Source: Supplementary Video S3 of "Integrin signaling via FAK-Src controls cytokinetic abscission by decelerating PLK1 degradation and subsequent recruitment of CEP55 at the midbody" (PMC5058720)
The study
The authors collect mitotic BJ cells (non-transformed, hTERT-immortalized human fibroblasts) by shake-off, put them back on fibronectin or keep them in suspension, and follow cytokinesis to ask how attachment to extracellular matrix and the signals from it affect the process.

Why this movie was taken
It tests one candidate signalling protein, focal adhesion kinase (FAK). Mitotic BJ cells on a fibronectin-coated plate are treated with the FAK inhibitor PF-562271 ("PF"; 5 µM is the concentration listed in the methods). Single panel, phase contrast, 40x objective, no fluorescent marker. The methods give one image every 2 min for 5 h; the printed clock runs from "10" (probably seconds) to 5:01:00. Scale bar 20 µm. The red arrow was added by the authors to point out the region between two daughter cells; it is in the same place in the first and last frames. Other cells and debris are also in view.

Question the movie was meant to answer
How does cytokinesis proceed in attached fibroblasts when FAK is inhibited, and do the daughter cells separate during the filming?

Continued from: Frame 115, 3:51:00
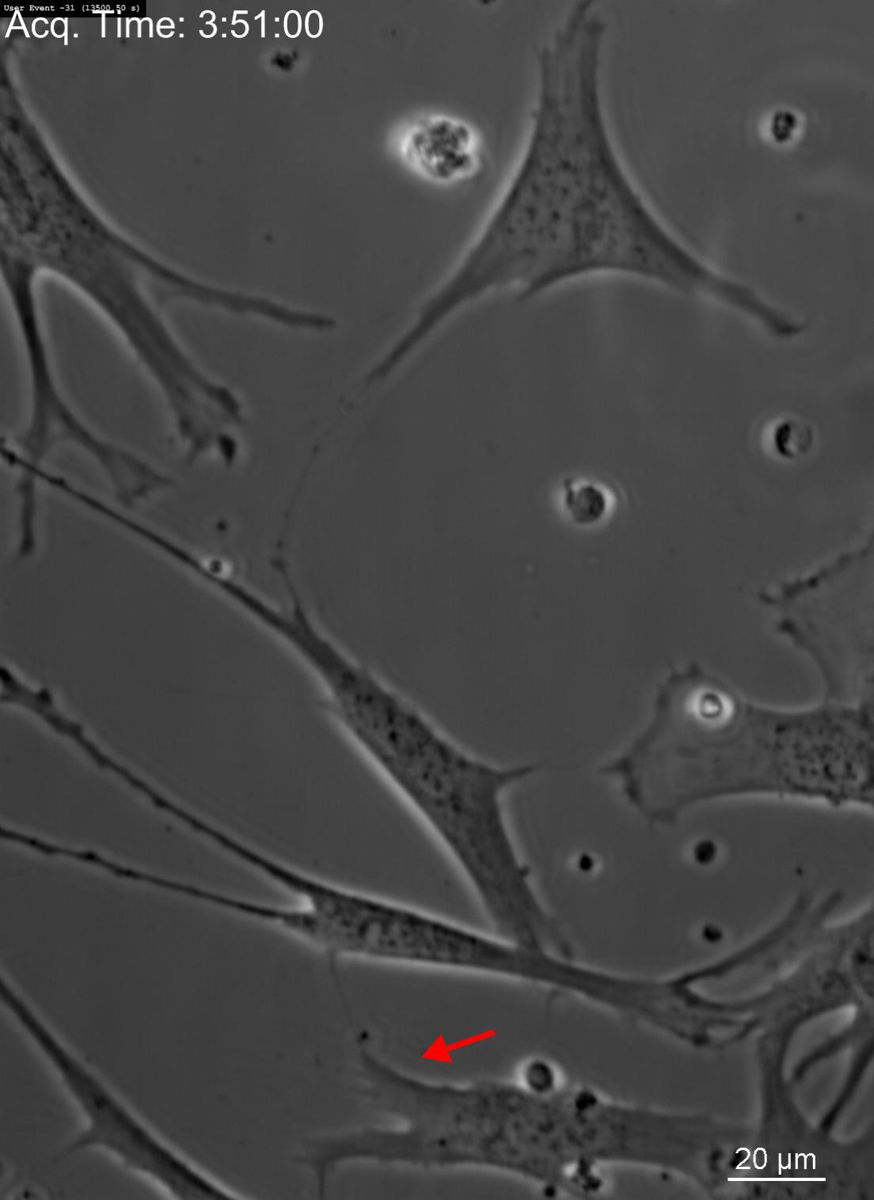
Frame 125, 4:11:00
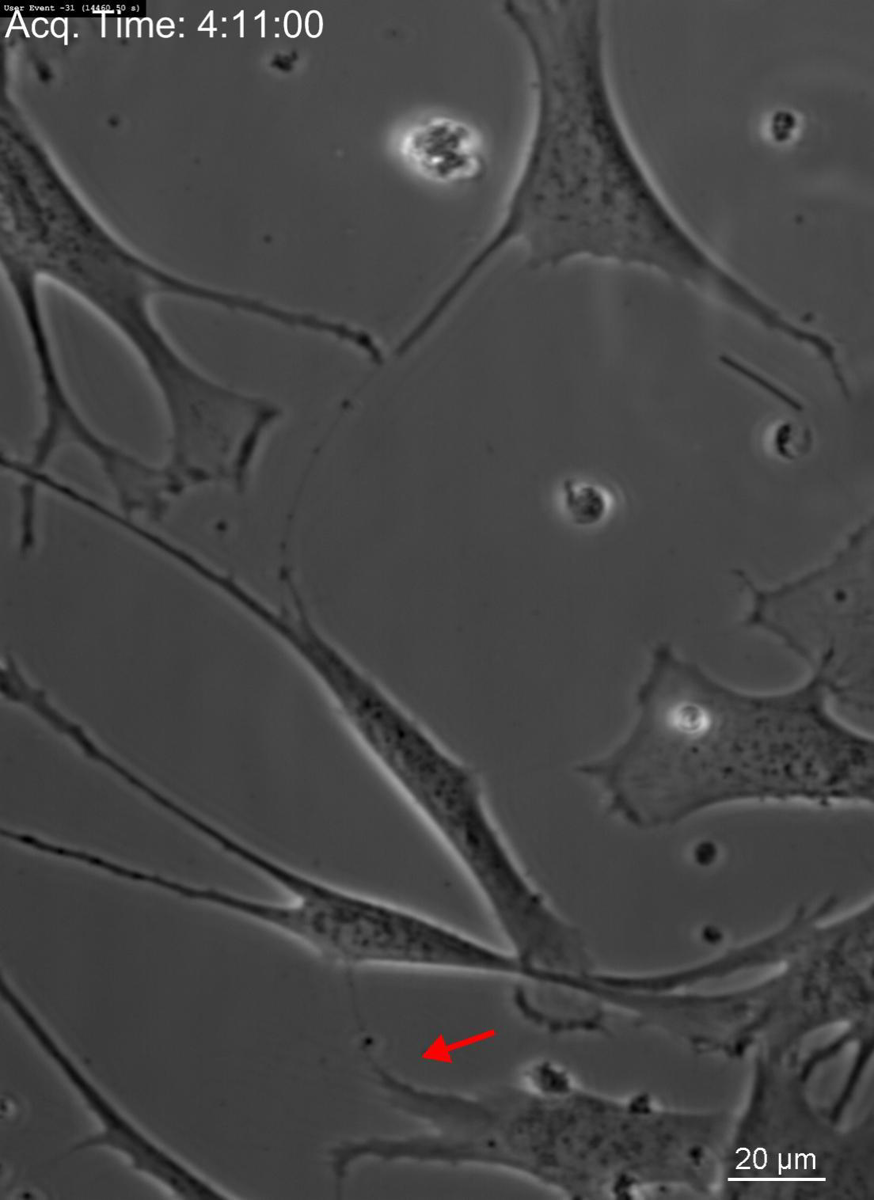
The unarrowed pair's lower sister now commits to its foot and appears to cross the arrowed pair's upper cell. Its freed side spike shrinks to a low shoulder while the foot widens. From about 3:55 a small lamella emerges directly opposite, growing into a dark-rimmed, ruffled lobe nearly 20 µm wide. Actin-driven protrusion beneath or over the neighbour probably explains this, although the crossed cell could be making the lobe itself.

The upper sister extends its lower front arm by over 10 µm. The thick part of its tail first pulls back by nearly 20 µm by about 3:59, leaving thin parallel threads along its old course, then refills by roughly 12 µm as a straight rod by 4:09. Cytoplasm flowing back into a membrane tube would do this, so the strand is probably still open to the upper sister. A neighbour's fine process reaches the thread at about 4:03, just before the rod lengthens, so contact might contribute. The older curved thread persists, still following its old course.

In the arrowed pair, the lower sister's peak withdraws several micrometres but leaves the bead almost in place, now with thin filament on both sides. A midbody would look like this, but so would a bead on a substrate-bound retraction fibre. Neither link visibly breaks, though continuity in phase contrast cannot exclude a completed cut.

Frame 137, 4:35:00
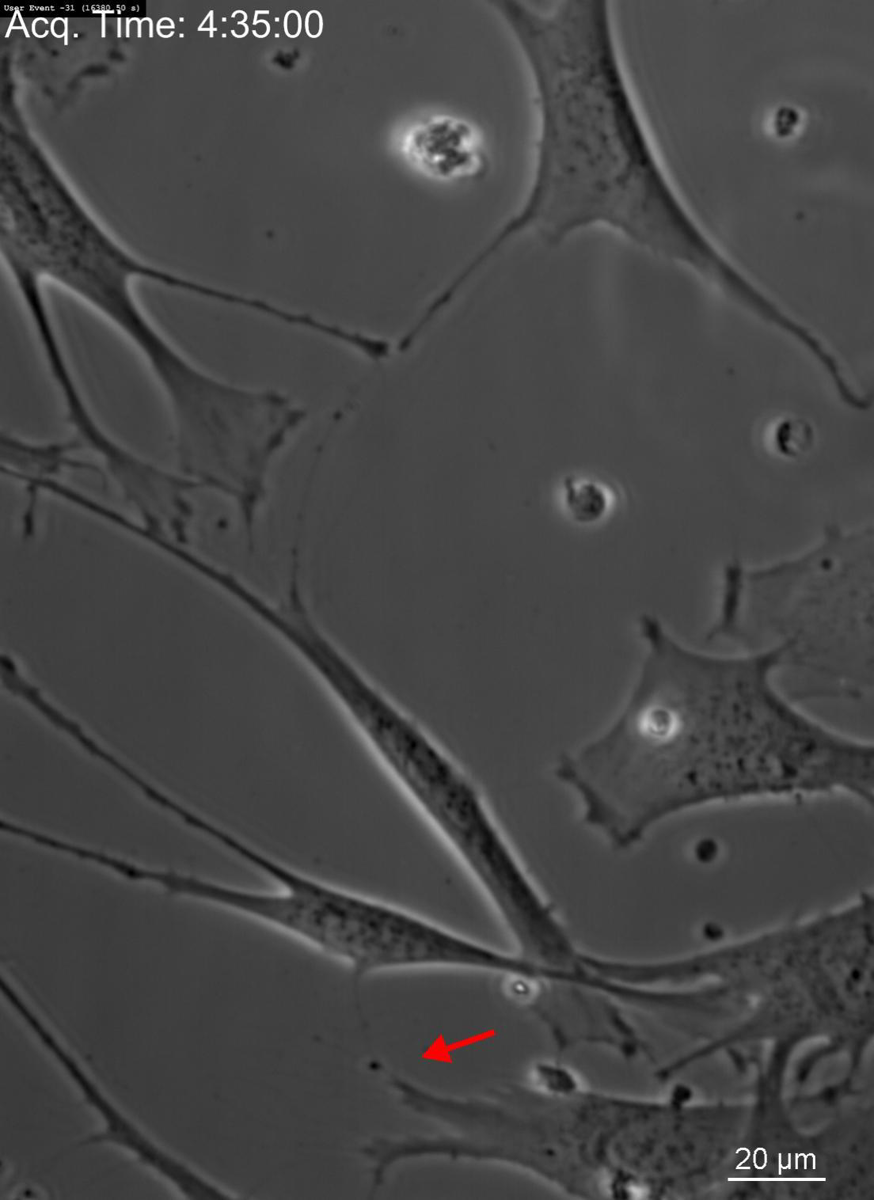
The unarrowed pair's lower sister carries its front past the crossed cell. The lobe beyond the crossing extends by about 10 µm and swings in line with the sister's long axis, ending in a broad, dark-rimmed tip, while the foot on the near side narrows. This favours the sister owning the lobe, probably pushing actin-rich lamella onto fresh fibronectin, though the overlap still hides continuity.

The upper sister's concave front deepens, but its tail tip stays beside the neighbour's process while the tail thins and becomes beaded. Its rear remains anchored, to the matrix or perhaps to that neighbour. The curved thread persists, very faint.

In the arrowed pair, the lower sister's peak withdraws several micrometres and the bead, nearly still until now, follows it by about 5 µm. A second, smaller granule on the filament keeps its place, so the stretch between granule and bead lengthens from about 5 to 8 µm and fades. The bead therefore seems tethered to the lower sister, while the filament toward the upper sister is probably stuck to the matrix. That modestly favours a movable midbody over a substrate-fixed bead, but the faint filament cannot show whether abscission has occurred.

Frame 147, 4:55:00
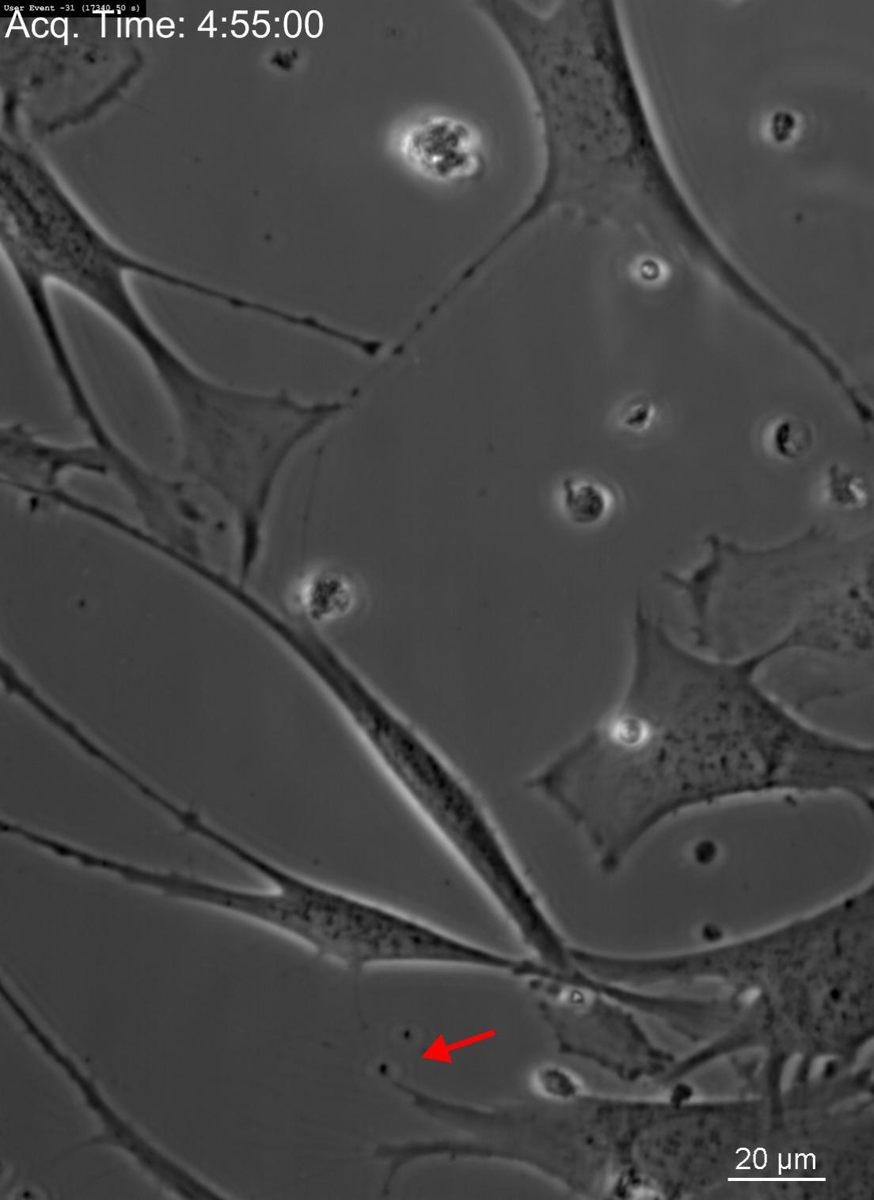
The unarrowed pair's upper sister still moves forward against a stuck rear. Its tail tip stays beside the neighbour's process while the tail narrows to a fine beaded strand, probably because cytoplasm drains into the advancing body, leaving membrane tethered to the matrix or the neighbour. The older thread runs on from this strand, and the neighbour spreads a lamella by nearly 10 µm to meet it, making the thread's continuity harder to judge. The same neighbour extends a second tip onto the lower sister's long process.

The lower sister keeps its slender axis as the lobe beyond the crossing advances another 5–10 µm, so protrusion continues under the inhibitor.

In the arrowed pair, the bead shifts only a couple of micrometres and stays near the lower sister's peak. From the upper sister, the filament can be followed as far as the small fixed granule, but the last stretch to the bead is now too faint to trace, as expected of a link stretched below visibility or of one already cut. A second dark dot nearby is present only at the end and is probably drifting debris. Nearly five hours in, the cell bodies are well apart, but neither completed nor failed abscission is demonstrated.

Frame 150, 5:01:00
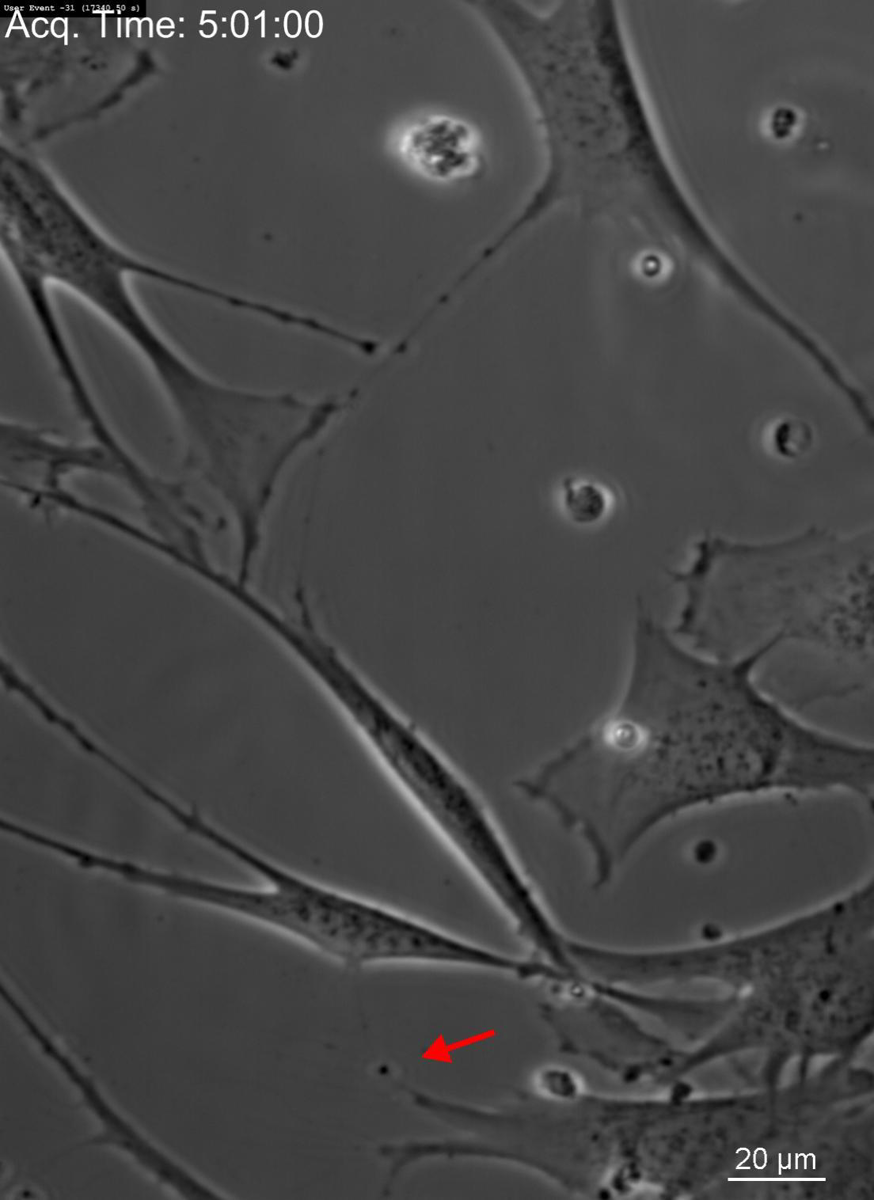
The FAK-inhibited cells end the recording well spread and far apart, yet with fine links still traceable. A drifting particle leaves the unarrowed pair's lower sister and uncovers a short spike where the old thread meets its flank. The thread therefore still appears rooted in that sister, and runs toward the upper sister's beaded, barely moving tail. This makes a long adherent bridge somewhat more plausible than I allowed, but a retraction fibre also fits, and the neighbour's lamella, whose edge darkens and ruffles, still hides the join.

In the arrowed pair, the bead stays almost in place while the lower sister's peak draws back slightly; the second dot has gone, confirming debris. The same compact body has been followed between these sisters since about 33 minutes, so if it is the midbody it has lasted about four and a half hours. Untreated attached BJ fibroblasts usually finish abscission in 2–3 hours (PMC5823655), so this fits delayed or failed abscission, although the last few micrometres of filament before the bead cannot be resolved.

Adhesion, spreading and migration therefore did not require full FAK activity here. Neither pair visibly severs its link, but proof of blocked abscission would need treated and untreated cells counted side by side, with tubulin, midbody or ESCRT markers.

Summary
These fibroblasts couple division to re-adhesion: a cortical ring furrows the cell, integrin-based adhesion and actin drive spreading, and traction stretches whatever still joins the sisters until ESCRT-III cuts it. Ring, integrins and ESCRT are known from other work and are not visible here.

With FAK inhibited, both pairs start rounded and furrowed. Probing begins by 7 minutes and rapid spreading by 19. The unarrowed pair polarizes by 31 minutes while the arrowed pair spreads radially; the arrowed pair's sharp boundary, from about 43 minutes, strongly favours a closed furrow. A compact dark body about 1.5 µm wide sits between the arrowed sisters from about 33 minutes and is still there at 5:01. By 1:27 all four daughters are elongated and pulling apart. From 1:53 the arrowed sisters draw out a neck that takes up this body by 2:03, splits into fine threads by 2:11, thickens near 2:29 and is thin again by 2:53. The unarrowed sisters go from two links to one traceable thread by about 3:07, leaving a dark granule behind. Neighbours, crossings and overlaps then complicate the scene, and fine links remain traceable, faintly, at 5:01.

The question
Largely answered. With the inhibitor present, attached fibroblasts furrow, spread and migrate apart, but neither pair visibly severs its link in five hours. The authors' legend calls the arrowed structure a stretched, narrow intercellular bridge that remained uncut, and a midbody-like body lasting about four and a half hours between the sisters supports that. In the paper's untreated movie, an attached pair starts at a similar stage, shows a similar dark dot on a thin link, and parts at about 2:27–2:33; attached BJ cells usually need 2–3 hours (PMC5823655). In the suspension movie the daughters stay rounded and joined at 3:20. The best reading is that FAK inhibition spares early cytokinesis and separation of the cell bodies but delays or prevents the final cut, as expected if FAK signalling is needed to bring TSG101 and ALIX, and so ESCRT-III, to the midbody (PMC5823655, PMC9791049). Limits remain: one pair per condition in the comparison movies, no markers, and at the end the last stretch between filament and body is too faint to prove continuity.

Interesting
First, the arrowed pair's dark body sits at the upper sister's margin until about 1:53, then leaves with the neck and follows the lower sister, travelling about 18 µm between 2:11 and 5:01. Being held by each sister in turn fits a midbody on a shared bridge. After 4:11 it moves away from a small fixed granule on the filament, so the upper part of the link is probably stuck to matrix. I am fairly confident of the tether and moderately confident of the midbody; live tubulin with MKLP1 or CEP55 would test this.

Second, the unarrowed sisters' thread lengthens along a curved path as the upper tail retreats, and the tail's cytoplasm pulls back and then refills it by about 12 µm near 4:09, as in an open membrane tube. It could be a bridge stuck to matrix, or a retraction fibre still joined to one cell. I cannot choose; tubulin and integrin labels, or photobleaching a cytoplasmic dye across it, would help.

Third, these cells can release some adhesions (a process collapses by 1:27, another detaches near 3:43), yet the upper sister's rear sticks after 4:11. Incomplete FAK inhibition or slower adhesion turnover could contribute, but so could contact with a neighbour. Confidence is low; phospho-FAK blots and live paxillin turnover, with and without inhibitor, would test it.

